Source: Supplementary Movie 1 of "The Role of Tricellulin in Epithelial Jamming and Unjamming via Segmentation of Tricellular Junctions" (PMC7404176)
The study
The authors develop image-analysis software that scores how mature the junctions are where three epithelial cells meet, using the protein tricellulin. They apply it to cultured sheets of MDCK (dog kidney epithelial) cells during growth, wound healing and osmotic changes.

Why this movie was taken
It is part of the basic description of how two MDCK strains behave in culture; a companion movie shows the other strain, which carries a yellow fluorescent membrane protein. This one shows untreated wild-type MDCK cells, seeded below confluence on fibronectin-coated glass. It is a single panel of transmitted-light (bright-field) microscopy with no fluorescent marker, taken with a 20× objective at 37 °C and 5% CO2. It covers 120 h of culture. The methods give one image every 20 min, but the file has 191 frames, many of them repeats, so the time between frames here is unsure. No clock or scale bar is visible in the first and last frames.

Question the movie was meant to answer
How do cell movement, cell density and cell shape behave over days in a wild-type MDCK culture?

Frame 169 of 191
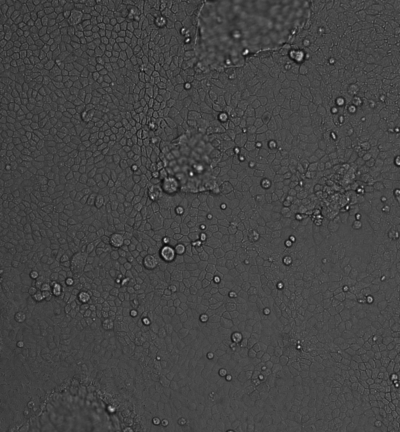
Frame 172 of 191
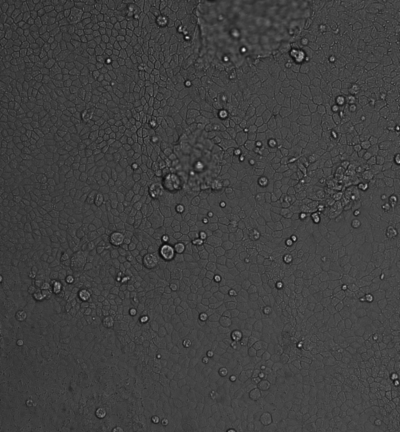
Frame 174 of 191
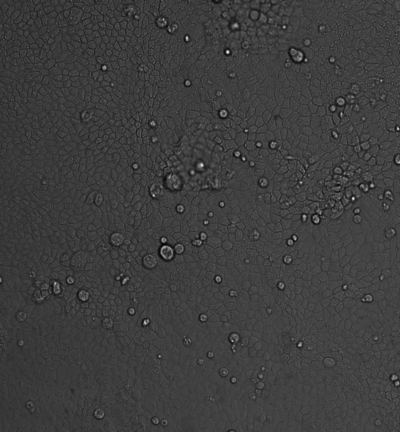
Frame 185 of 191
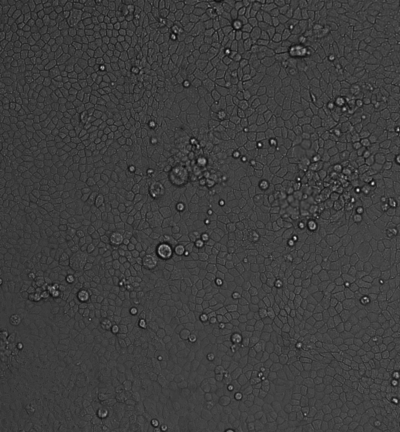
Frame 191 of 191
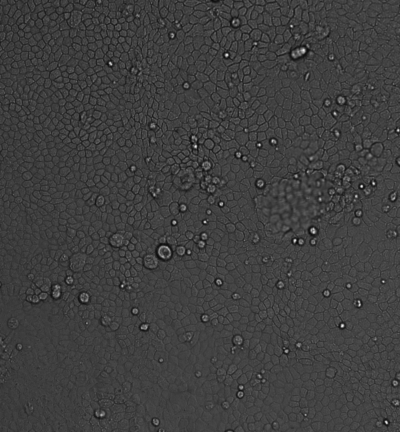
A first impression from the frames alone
Domes fill over several steps, empty in one, and one refills. Seen: raised, blurred, sharply bounded groups of cells lose their height within one sampled step (lower left by frame 170, top by 174, small right dome by 182, central by 185). No open gap is left. The right dome rises again over several steps and is broad by frame 191. Known: MDCK domes form by ion and water transport under a sealed sheet. Inference: filling is set by pumping, while emptying is a threshold failure of a seal that later recovers. This makes the movie an unplanned test of junction strength and repair, which the background (movement, density, shape) does not mention and which bears on tricellulin. The leak itself is not visible.

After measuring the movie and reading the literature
Kidney-cell domes mostly collapse within one frame
In one field of an old, crowded sheet of dog kidney cells, four raised blisters lost most of their lift within one movie frame, with no open hole that can be seen, and one of them then swelled again at the same place.

Whether junctions open and reseal cannot be tested here: the movie is bright-field, without tracer, z-stack or junction marker. What can be tested is how the domes rise and fall.

In one field of six-day-old wild-type MDCK cells, 4 of 4 domes lose most of their blur, a stand-in for height, within one frame: 75% at the top (frame 174), 72% in the centre (185), 89% on the right (182), 61% at lower left (170). Each step exceeds every step in same-size windows elsewhere in the field. Flat controls change only slowly, so a focus jump is unlikely.

Several measurements narrow this. By blurred area the top dome takes two frames. The lower-left dome falls while focus and brightness are still settling. The central dome first shrinks slowly. A looser window on the right dome did not show its fall as unusual; the tight window was placed afterwards.

Filling was seen in 2 of 4 domes, in three episodes. The centre (176-184) and the right refill (183-191) are gradual, with no step above 38% of the rise. The first right rise has 85% of its index change in one step, although the pictures show lift growing over 178-181. One of four domes refills, at the same site and larger.

The interval is not printed; mitoses with two-frame metaphase plates fit the 20 minutes in Methods. A fall would then take about 20-40 minutes or less and the refill under three hours, by inference.

Ordinary dome physiology explains this best. Pumping inflates domes, whose volume is known to fluctuate (PMC10329037). A fast fall suggests a leak and renewed rise suggests re-sealing, but fluid escaping beneath the sheet remains possible. Crowded, wrinkled cells after the central collapse fit stretched sheet laid flat. Domes fell at different sizes, so no size threshold is shown. Rounded cells on a shoulder preceded one of four falls. Nothing here tests tricellulin.

The paper uses these movies for velocity and density. Text and supplement searches returned no domes, and Figures 1 and 3 and Supplementary Figures 1 and 2 do not plot them. Figures 2, 4, 5 and 6 were not opened. The PM-YFP movie shows no clear cycle by eye, but it is full of floating cells.

The opened papers call dome fluctuation slow; I recall, but could not open, work on collapse and re-swelling. The event is real but a modest example of known behaviour. A tracer with a ZO-1 or tricellulin reporter would decide whether junctions open.

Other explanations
1. Fluid escapes beneath the surrounding sheet or into a neighbouring dome (about 20%). For: no opening seen; the right patch begins to rise at about 178, after the top falls at 174. Against: several frames' delay, no moving blister seen between sites. Not excluded.

2. Sudden contraction or change in transport (about 8%). For: the central dome ends as a tight clump; actomyosin affects dome stability (PMC10690596). Against: contraction alone does not remove enclosed fluid.

3. Disturbance at session start or medium change as trigger (about 50% for lower left, about 10% for the other three). For: lower left falls at 170 during focus settling. Against: the others fall at 174, 182, 185, singly, while neighbours stay raised. This concerns the trigger and is compatible with a leak.

4. Focus shift or splice (under 3%). Against: no such step in other same-size windows at those frames; the same bright cells persist across collapses.

5. Piled cells (under 5%). Against: a continuous cobbled sheet that goes flat. The right patch contains a separate pile of small bright cells that stays; only its lower-left part domes.

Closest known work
NEAREST OPENED: PMC10329037 (passages). MDCK domes of designed footprint, inflated by apico-basal osmolyte pumping, with 'spontaneous fluctuations in dome volume'. Same: cells, domes, changing volume. Differs: patterned adhesion on soft PDMS; the passages read describe slow fluctuation and not a one-frame fall with refilling. Left as new: only the example itself, 4 falls and 1 refill on unpatterned glass.

PMC10690596 (opened, passages): untreated domes show 'slow swelling or shrinking', citing Latorre 2018 and Ishida-Ishihara 2020; actomyosin stabilises domes.

PMC6993169 (opened, passages): blastocysts collapse and re-expand, re-expansion by active Na+ transport; analogous, different system.

PMC12505278 (opened, passages): contractility and partner proteins control tricellulin localisation; no dome text returned.

PMC8346120 (search abstract only): tricellulin/angulin-1 loss affects water transport; a possible link only.

From memory, not opened: Latorre et al. 2018, which I recall describing dome collapse and re-swelling, and old hemicyst time-lapse work. A direct search did not return Latorre. This lead lowers the novelty.

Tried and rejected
Automatic dome masks: mark debris, shading and sparse cells, with large false regions on earlier days and in PM-YFP, so absence there rests on viewing. Loose right window: failed to separate the 182 fall; a tighter one did, chosen after seeing the dome. Local displacement to fix the interval: near the measurement floor on most days; mitosis duration used instead. Common critical size: not supported. 'Always slow filling': not supported by index for 1 of 3 episodes. Focus shift, repeats and drift rejected for 174, 182, 185; start-up disturbance not rejected for 170. Ten literature searches found no open paper with the exact sequence; the search covers open titles and abstracts only.

